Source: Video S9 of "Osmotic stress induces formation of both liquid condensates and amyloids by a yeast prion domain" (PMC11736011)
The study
The authors express fluorescently tagged parts of the translation termination factor Sup35, from several yeast species, in Saccharomyces cerevisiae. They test how high-salt or other hyperosmotic treatment affects the protein's distribution and the assemblies it may form.

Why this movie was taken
It follows individual living S. cerevisiae cells ([psi- pin-], so without pre-existing prions; sup35-ΔNM, so lacking the chromosomal Sup35NM-coding region). They carry the Sup35NM region of the distantly related yeast Ogataea methanolica fused to YFP (shown green). It is expressed from a copper-inducible promoter without added copper, so at moderate rather than high levels. Cells are incubated in 1 M KCl. Single-panel time-lapse fluorescence microscopy; according to the legend, one frame every 10 min for a total of 170 min. The file repeats frames. No clock or scale bar is visible in the frames supplied; the delay between KCl addition and the first frame is not stated.

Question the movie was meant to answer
Without overproduction, does the distribution or shape of the YFP signal within single cells change during continued osmotic stress, and if so how and when?

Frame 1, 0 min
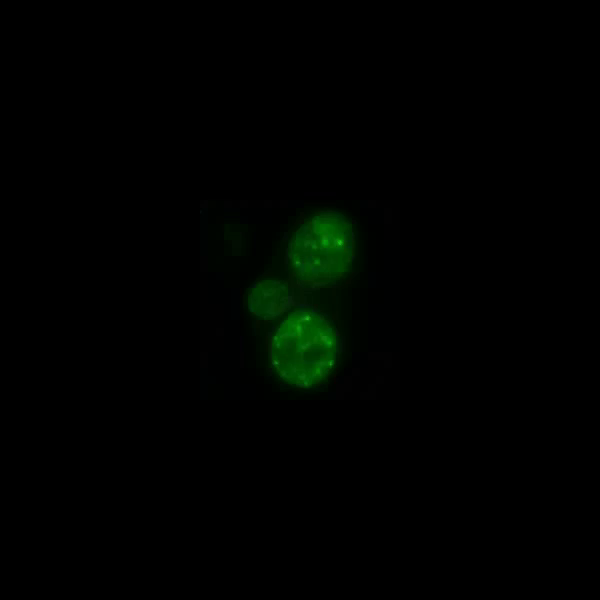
Budding yeast cells carry a YFP-tagged piece of a translation factor, and in the two large ones this protein is already partly gathered into foci. Sup35 (eRF3) helps release finished proteins at stop codons through its C domain. The N domain is prion-forming, and the charged M region influences solubility. The reporter is NM alone, from *O. methanolica*. The host lacks its own NM region and has no pre-existing prions, so no inherited prion should be seeding the foci.

In 1 M KCl, yeast lose water within seconds to minutes, which crowds the cytoplasm. They then activate the HOG pathway and accumulate glycerol to recover volume over tens of minutes or longer. The movie asks what NM does as this stress continues.

Now, much NM-YFP remains diffuse in the cytoplasm, excluded from darker areas that are probably vacuoles. The lower large cell holds a dozen or so small foci, many near the cortex; the upper one has about five or six. The small, dimmer cell, perhaps a daughter, shows no clear foci, and a fourth neighbour is barely above background, so expression differs strongly between cells. Since the time since KCl addition is unknown, the foci could predate the salt. A salt response is likelier: with *S. cerevisiae* NM-YFP, even overproduced, foci are very rare without stress and 1 M KCl strongly promotes them (PMC13566377). Shape alone cannot separate liquid condensates from solid aggregates.

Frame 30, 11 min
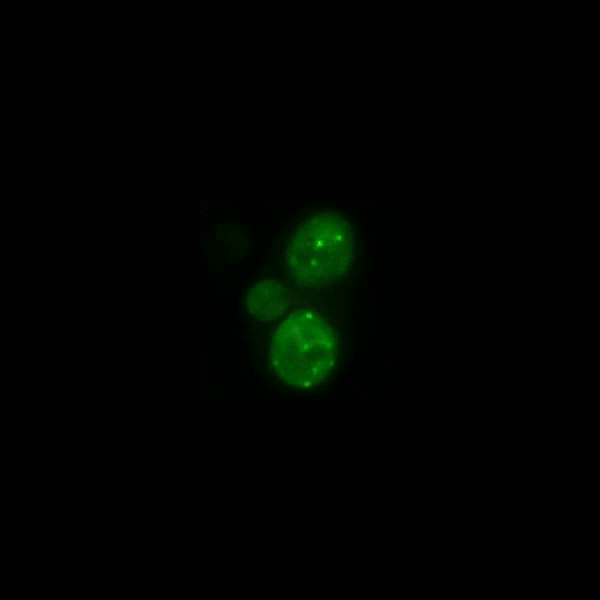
NM-YFP in the two large cells is now concentrated in fewer foci, some of them brighter, so the assemblies are changing within about one 10-min sampling step. In the upper cell, the faint foci beside the central one are gone and that focus has brightened, while the one near the left cortex has become dim and blurred. The lower cell drops from a dozen or so foci to about seven; the pair along its left cortex is lost, while foci at the two ends and one beside the dark, probably vacuolar area stand out more.

This would fit coarsening, in which small assemblies fuse or lose molecules to larger ones through the diffuse pool. No merger is caught, though, and foci drifting out of a single focal plane, or some simply dissolving, could look similar. Abundant diffuse NM-YFP remains, and cell size shows no clear change. The small cell still lacks foci, so assembly continues to differ between cells under the same stress.

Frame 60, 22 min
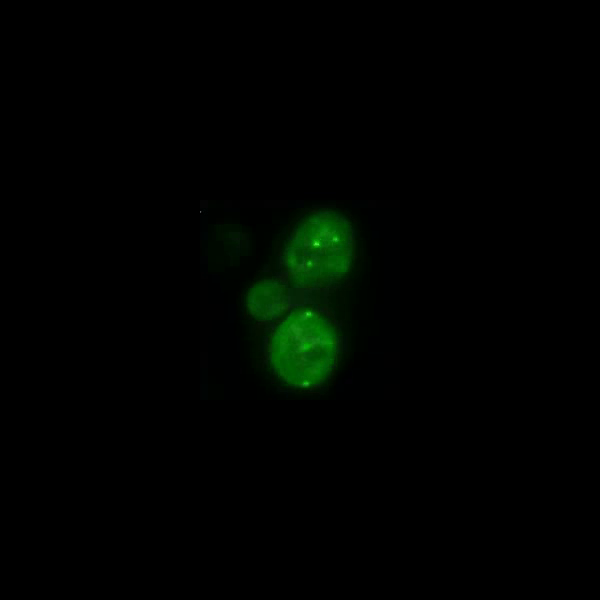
The lower cell keeps losing its smaller NM-YFP assemblies while its most prominent ones persist. The foci along both flanks and the one beyond the dark, probably vacuolar area are gone, cutting about seven to three: one at each end and a more smeared central one. The survivors do not clearly brighten and the cytoplasm stays strongly fluorescent, so this interval supports coarsening less than the last one did. The small assemblies may simply be dissolving into the diffuse pool, perhaps as the cell adapts and crowding eases, although loss of focus or compression could also hide faint foci.

The upper cell's three foci persist and shift slightly together, keeping their spacing, while the left cortical signal is now only a diffuse patch. Freely diffusing particles should scramble over 10 min, so these are probably held by a shared structure or slowed by crowded cytoplasm, and the cell may have turned slightly. The small cell remains diffuse.

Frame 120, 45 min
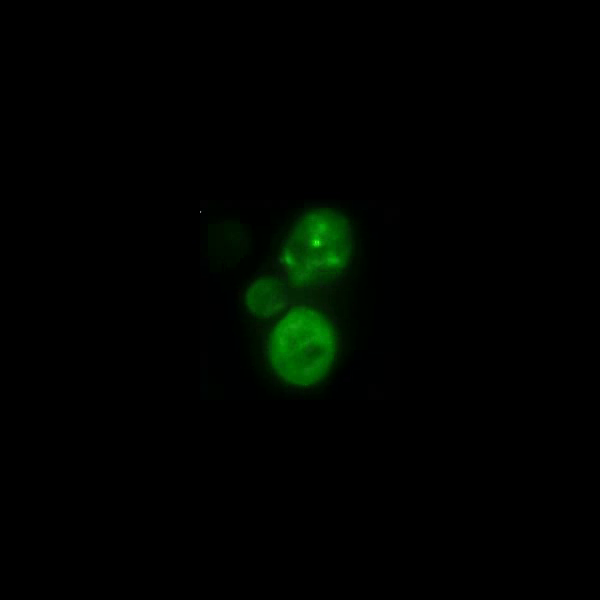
The two large cells now diverge: the lower one loses its last visible NM-YFP foci, while the upper one keeps or rebuilds assemblies. In the lower cell the two end foci dim first, then all three vanish, leaving a rather uniform cytoplasm around the dark, probably vacuolar area. Fading in place, with no larger focus gaining, favours dissolution over coarsening, as expected of reversible assemblies rather than a stable amyloid. The diffuse signal cannot confirm this: the foci held only about 3% of the cell's signal at the start, and the diffuse rise by 45 min is shared by every cell in view. The dark area is also sharper, so a focal shift may contribute.

In the upper cell the right-hand focus disappears first and the lower one later. The central focus blurs, then returns bright at the same site it has held since 11 min, while broader patches strengthen at the left cortex, the lower right side and above the centre. These could be growing assemblies, out-of-focus ones, or cytoplasm squeezed between vacuole and cortex. The trio's break-up weakens my earlier idea that a shared structure held it. The small cell stays diffuse, so salt alone does not set the outcome.

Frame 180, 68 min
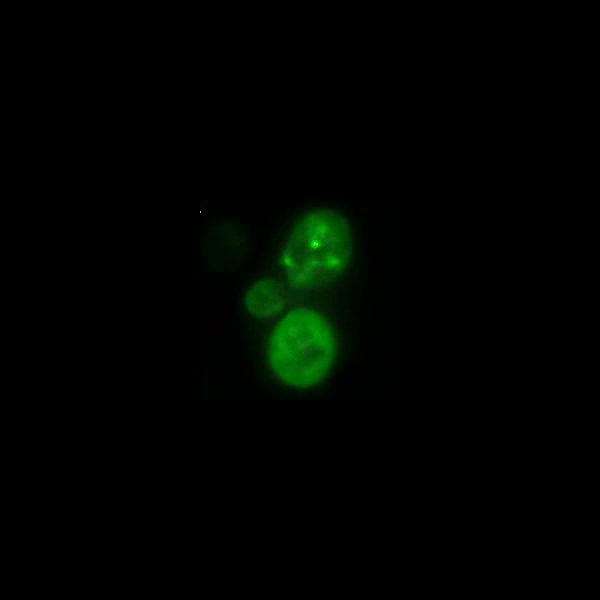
The two large cells have settled into different states: the lower one stays free of foci for over 20 min while the upper one keeps its assemblies. Lasting loss through shifting views of the same dark, probably vacuolar area strengthens dissolution over a brief focal shift, and suggests that continued salt is not enough to rebuild foci there, perhaps because this cell has adapted.

In the upper cell, the central focus and the left cortical and lower right patches hold their places. All cells look brighter at 68 min, so the patches' brightening is mostly a shared change rather than recruitment. Such persistence favours real, slow-moving assemblies, although protein-rich cytoplasm wedged beside a vacuole remains possible for the patches. A faint spot between them becomes sharper only at 68 min, so it may be refocusing.

The lower cell has the slightly brighter diffuse NM-YFP yet no foci. That argues against local protein level alone deciding which cell assembles, but cell thickness and vacuoles also affect apparent brightness. Crowding, binding partners or assembly maturity may differ. The small cell remains without clear foci.

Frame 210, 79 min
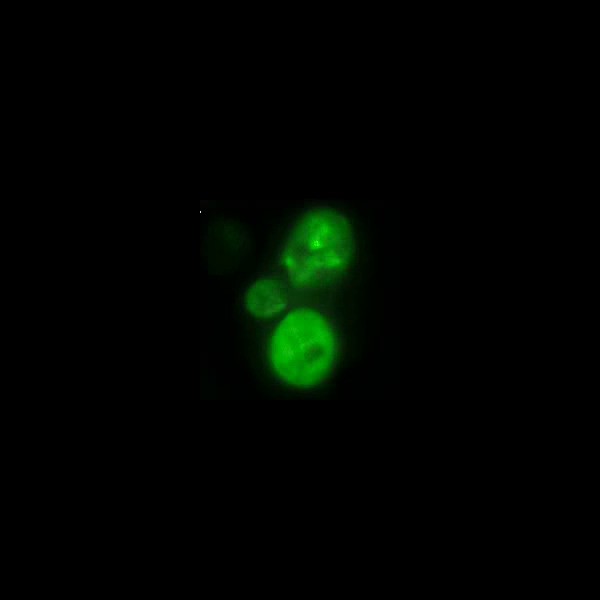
The assemblies do not visibly change: the lower cell stays without distinct NM-YFP foci and the upper cell keeps its central focus, while every cell in view brightens together. The two large cells and the small one all rise by about 30% and the very dim neighbour by about 20%, so this is not a response of the lower cell. Four cells with very different protein levels are unlikely to gain signal in near proportion within one interval through new synthesis. A change in illumination or detection is the simplest cause, although a shared shift in pH or chloride, to which YFP is sensitive (PMC4783657), cannot be excluded. The lower cell's grainy texture is too faint to count as new foci.

In the upper cell the central focus holds its place, and the left cortical and lower right patches remain. All of them stand out less, and the lower right patch blends with the middle spot into a band. Because contrast falls at every site together, cell edges look softer and the brightest point is close to the detection limit, this blending says little about whether that patch is an assembly or protein-rich cytoplasm between vacuoles. The small cell remains without clear foci.

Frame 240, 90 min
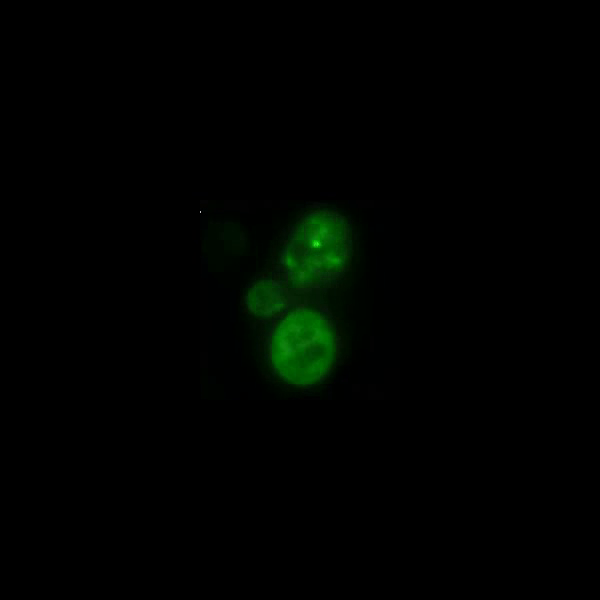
NM-YFP in the upper cell stays assembled in its long-lived central focus, while the total signal falls by about 40% in all three cells and by a similar fraction in the dim neighbour. Loss of so much protein everywhere within one interval is unlikely, so the brightening at 79 min was a passing, shared change, most simply in illumination or detection, and neither the rise nor the fall reports synthesis, degradation or recruitment.

The central focus and the left cortical and lower right patches regain the contrast with the cytoplasm they had at 68 min. The lower right patch is again distinct from the band beside it. This shows that the sites themselves persisted through the bright frame rather than dispersing and reassembling.

The lower cell still forms no foci. Its dark area extends further and fainter dark regions show above it, probably vacuoles that the brighter, softer frame had hidden, or a small rearrangement. The small cell's tip nearest the lower cell is now somewhat brighter than the rest of it, but it has no clear focus.

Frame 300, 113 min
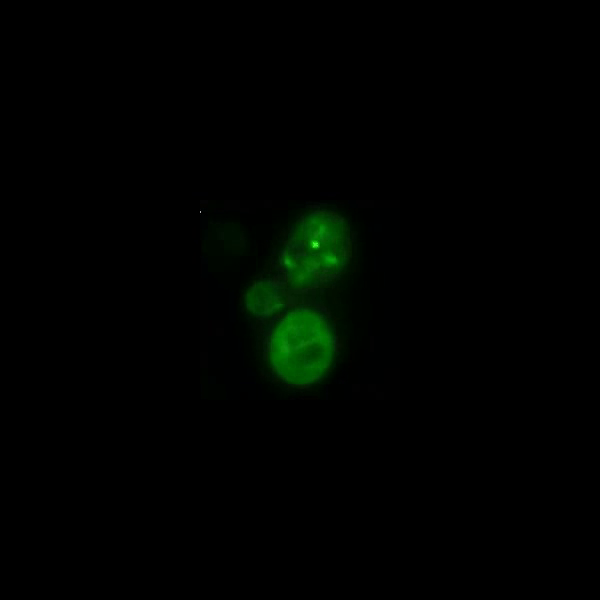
The upper cell keeps NM-YFP in the same three places under continued salt, so these sites now look like long-lived structures. The central focus has kept essentially the same site since at least 11 min, with one blurred spell at 34 min, and is compact and bright by 113 min. The left cortical and lower right patches soften slightly midway and then sharpen along with it, so refocusing explains this better than simultaneous recruitment. Once sharper, the lower right patch separates more clearly from the neighbouring cytoplasm, which favours a local assembly, though protein-rich cytoplasm between vacuoles is not excluded. Staying put could mean a solid-like assembly or a tethered condensate; position alone cannot tell them apart.

The lower cell still builds no foci, although its diffuse NM-YFP remains abundant. Its dark area lengthens, leaving a thin strip of fluorescent cytoplasm between it and a fainter dark region, probably vacuole lobes rearranging or entering focus. The small cell's tip nearest the lower cell stays slightly brighter, but too weakly to call an assembly.

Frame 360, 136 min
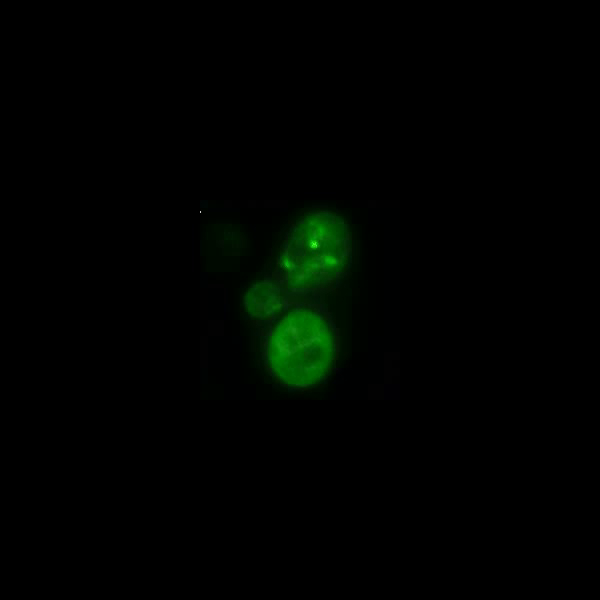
NM-YFP in the upper cell stays assembled at the same three sites, while the lower cell has still not rebuilt foci some 90 min after losing them, so the two cells' different states are holding under continued salt. The lower right patch softens briefly and then sharpens again, more like refocusing than disassembly and regrowth.

The shapes add a weak clue: the central focus is compact, but the left patch stays elongated along the cortex and the lower right one oblong. A free liquid droplet of this size would normally round up within minutes, so lasting elongation could mean a solid-like assembly. Soft edges make shape unreliable here, though, and a patch moulded by the cortex and neighbouring vacuoles, protein-rich cytoplasm or a cluster of unresolved foci would look the same.

In the lower cell, the dark area becomes shorter and rounder while the fluorescent strip beside it persists, consistent with modest vacuole rearrangement or a focal shift. The small cell's brighter tip becomes blunter but forms no distinct focus.

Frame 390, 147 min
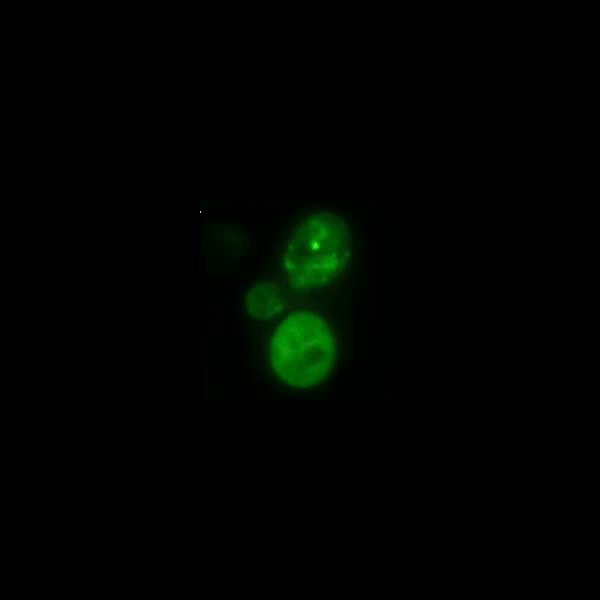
NM-YFP in the upper cell stays assembled in the compact central focus, but its two other sites become less distinct and faint new spots appear at the cell edge. The lower right patch fades into a broad band of fluorescent cytoplasm and the left cortical patch dims, while one spot shows above it along the left cortex and another on the right cortex. Partial disassembly with new assembly elsewhere is possible. Because the central focus stays sharp, a general loss of focus is unlikely, but cell edges are crisper than at 136 min, so a small focal shift could blur patches lying at one depth and reveal spots at another. Both patches have softened and recovered before, and the blending keeps protein-rich cytoplasm between vacuoles open as an explanation for the lower right one.

The lower cell still forms no foci; its slight brightening is largely shared with the upper cell, and the strip beside its dark area fades, probably with focus or vacuole rearrangement. The small cell's tip stays brighter, still too weakly to call an assembly.

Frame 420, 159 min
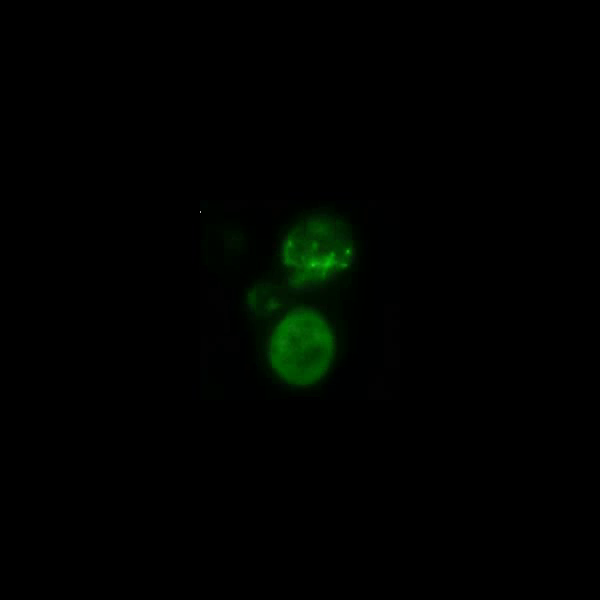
The upper cell now gathers NM-YFP into a different set of assemblies: the central focus, present since early in the movie, fades in place, while compact spots stand out along both flanks and a bright dot and a slanting, elongated streak appear within the band of cytoplasm below it. The share of the cell's signal in regions clearly brighter than the neighbouring cell's cytoplasm roughly doubles, from about 8% to 19%, so this looks like real concentration as well as a change of place. The flank spots were already faint at 147 min. A focal shift could still help reveal them, but the lower cell's edge is no sharper or softer than before. In other work on overproduced *S. cerevisiae* NM, some dots vanish while lines and rings grow toward the cell periphery (PMC4287349); here no growth from the old focus is seen.

All cells dim in this interval. The upper and lower ones fall by about the same quarter to third, so this much is shared and need not mean protein loss. The small cell falls further, to about half, leaving two blurred patches, perhaps cytoplasm pushed aside by a vacuole rather than assemblies; leakage, degradation or a pH or chloride effect on YFP could explain its extra loss. The lower cell still forms no foci.

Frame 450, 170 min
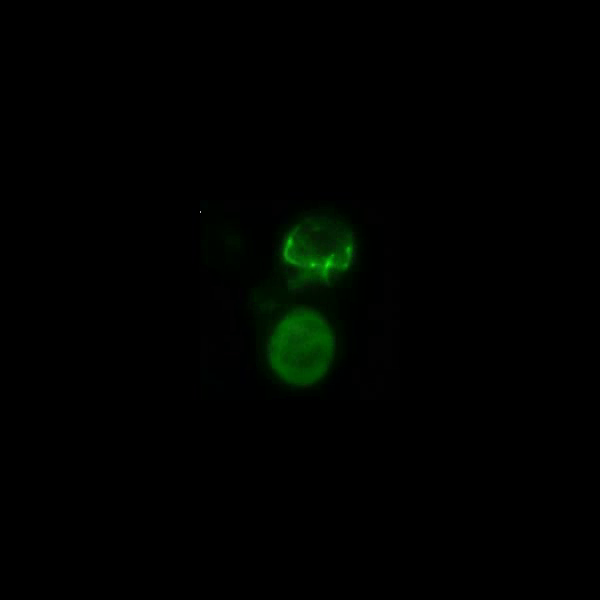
The upper cell now holds much of its visible NM-YFP in elongated structures around its edge: the left spot joins a bright arc that curves inward below it, and the right spot lengthens into a streak. The last trace of the central focus is lost as the interior darkens, while the bright dot and branched patch in the band below stay put and strengthen. About a third of the cell's signal is now in these bright structures, up from about a fifth at 159 min, yet the cell's total has not fallen relative to the lower cell. The simplest reading is that the diffuse pool drains into the assemblies, as when fibres recruit soluble protein. In the study's companion recordings of related *O. methanolica* constructs, dots give way to long filaments, with a similar drain where only N was expressed.

A swelling vacuole could press these structures outward and shape the dark interior, but moving cytoplasm aside should not by itself make strands two to three times brighter than the lower cell's cytoplasm, and the much dimmer top of the rim argues against an even layer. Resolution cannot show whether the strands are fibrils or amyloid.

The small cell dims further and loses both patches; since 147 min it has lost about half its signal relative to the lower cell, by leakage, degradation or local change in YFP. The lower cell dims by only about a tenth. Its edge is as crisp as at 0 min and it still lacks foci, so their loss was not just poor focus.

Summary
Sup35NM carries a prion-forming N domain and a charged M domain, and can exist as a soluble protein or in assemblies. Hyperosmotic salt draws water out of yeast and crowds the cytoplasm; cells normally adapt by accumulating glycerol. At 0 min, both large cells hold NM-YFP in small foci plus a diffuse pool, while the small cell is diffuse and a fourth neighbour barely expresses it. By 45 min the lower cell has lost its foci, probably by dissolution, and it builds none again through 170 min, even when its edge is as crisp as at the start. The upper cell keeps a compact central focus at nearly one site from at least 11 to 147 min, with patches at the left cortex and lower right from about 45 min that may be assemblies or compressed cytoplasm. At 159 min the central focus fades while cortical spots, a dot and a slanting streak stand out. By 170 min about a third of this cell's signal lies in bright arcs and streaks, mostly peripheral, around a dark interior. Brightness swings up to 147 min, including the peak at 79 min, are shared by all cells and are probably not biological. After that the small cell alone loses about half its signal relative to the lower cell.

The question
Yes: without added copper, NM-YFP changes distribution and shape within single cells, but differently in each. The lower cell goes from many foci (0 min) to diffuse (45 min onward). The upper cell goes from dots and patches (to 147 min) to elongated structures, first clear at 159 min and dominant at 170 min. Its interior empties while its total signal keeps pace with the lower cell's, so protein is probably recruited rather than lost. That fits conversion to filaments, as does the dot-to-filament change in companion recordings of related constructs. It does not show that the old focus itself became a filament, or that the filaments are amyloid; vacuole swelling or focal change could contribute. With so few cells, no unstressed control and an unknown start time, neither frequency nor salt dependence is established. The file holds 16 distinct images, so times are good to about one interval.

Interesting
1. Neighbouring large cells take opposite courses under the same salt. Adaptation, cell age or a rare nucleation event may decide whether assemblies dissolve or elongate. The divergence is clear; its cause is unknown. Tracking many cells with a Hog1 localisation reporter, then washing out salt, would test this.

2. A long, nearly static phase ends within one or two intervals, when strands appear and the diffuse pool drains. A delay followed by fast growth is what nucleated polymerisation would predict, but one cell cannot prove it. In overproduced *S. cerevisiae* NM, some dots also disappear as peripheral lines and rings grow (PMC4287349). Imaging every minute in z-stacks would show where strands start; FRAP, amyloid dyes and SDS-resistance assays would show whether they are solid or amyloid.

3. The small cell loses signal late without forming assemblies, and the late arcs in its large neighbour border a broad dark interior. Leakage, death or a pH effect on YFP could explain the first, and vacuole swelling could shape the second; both are guesses. A viability dye, a pH-insensitive second fluorophore and a vacuole-membrane marker would separate these.

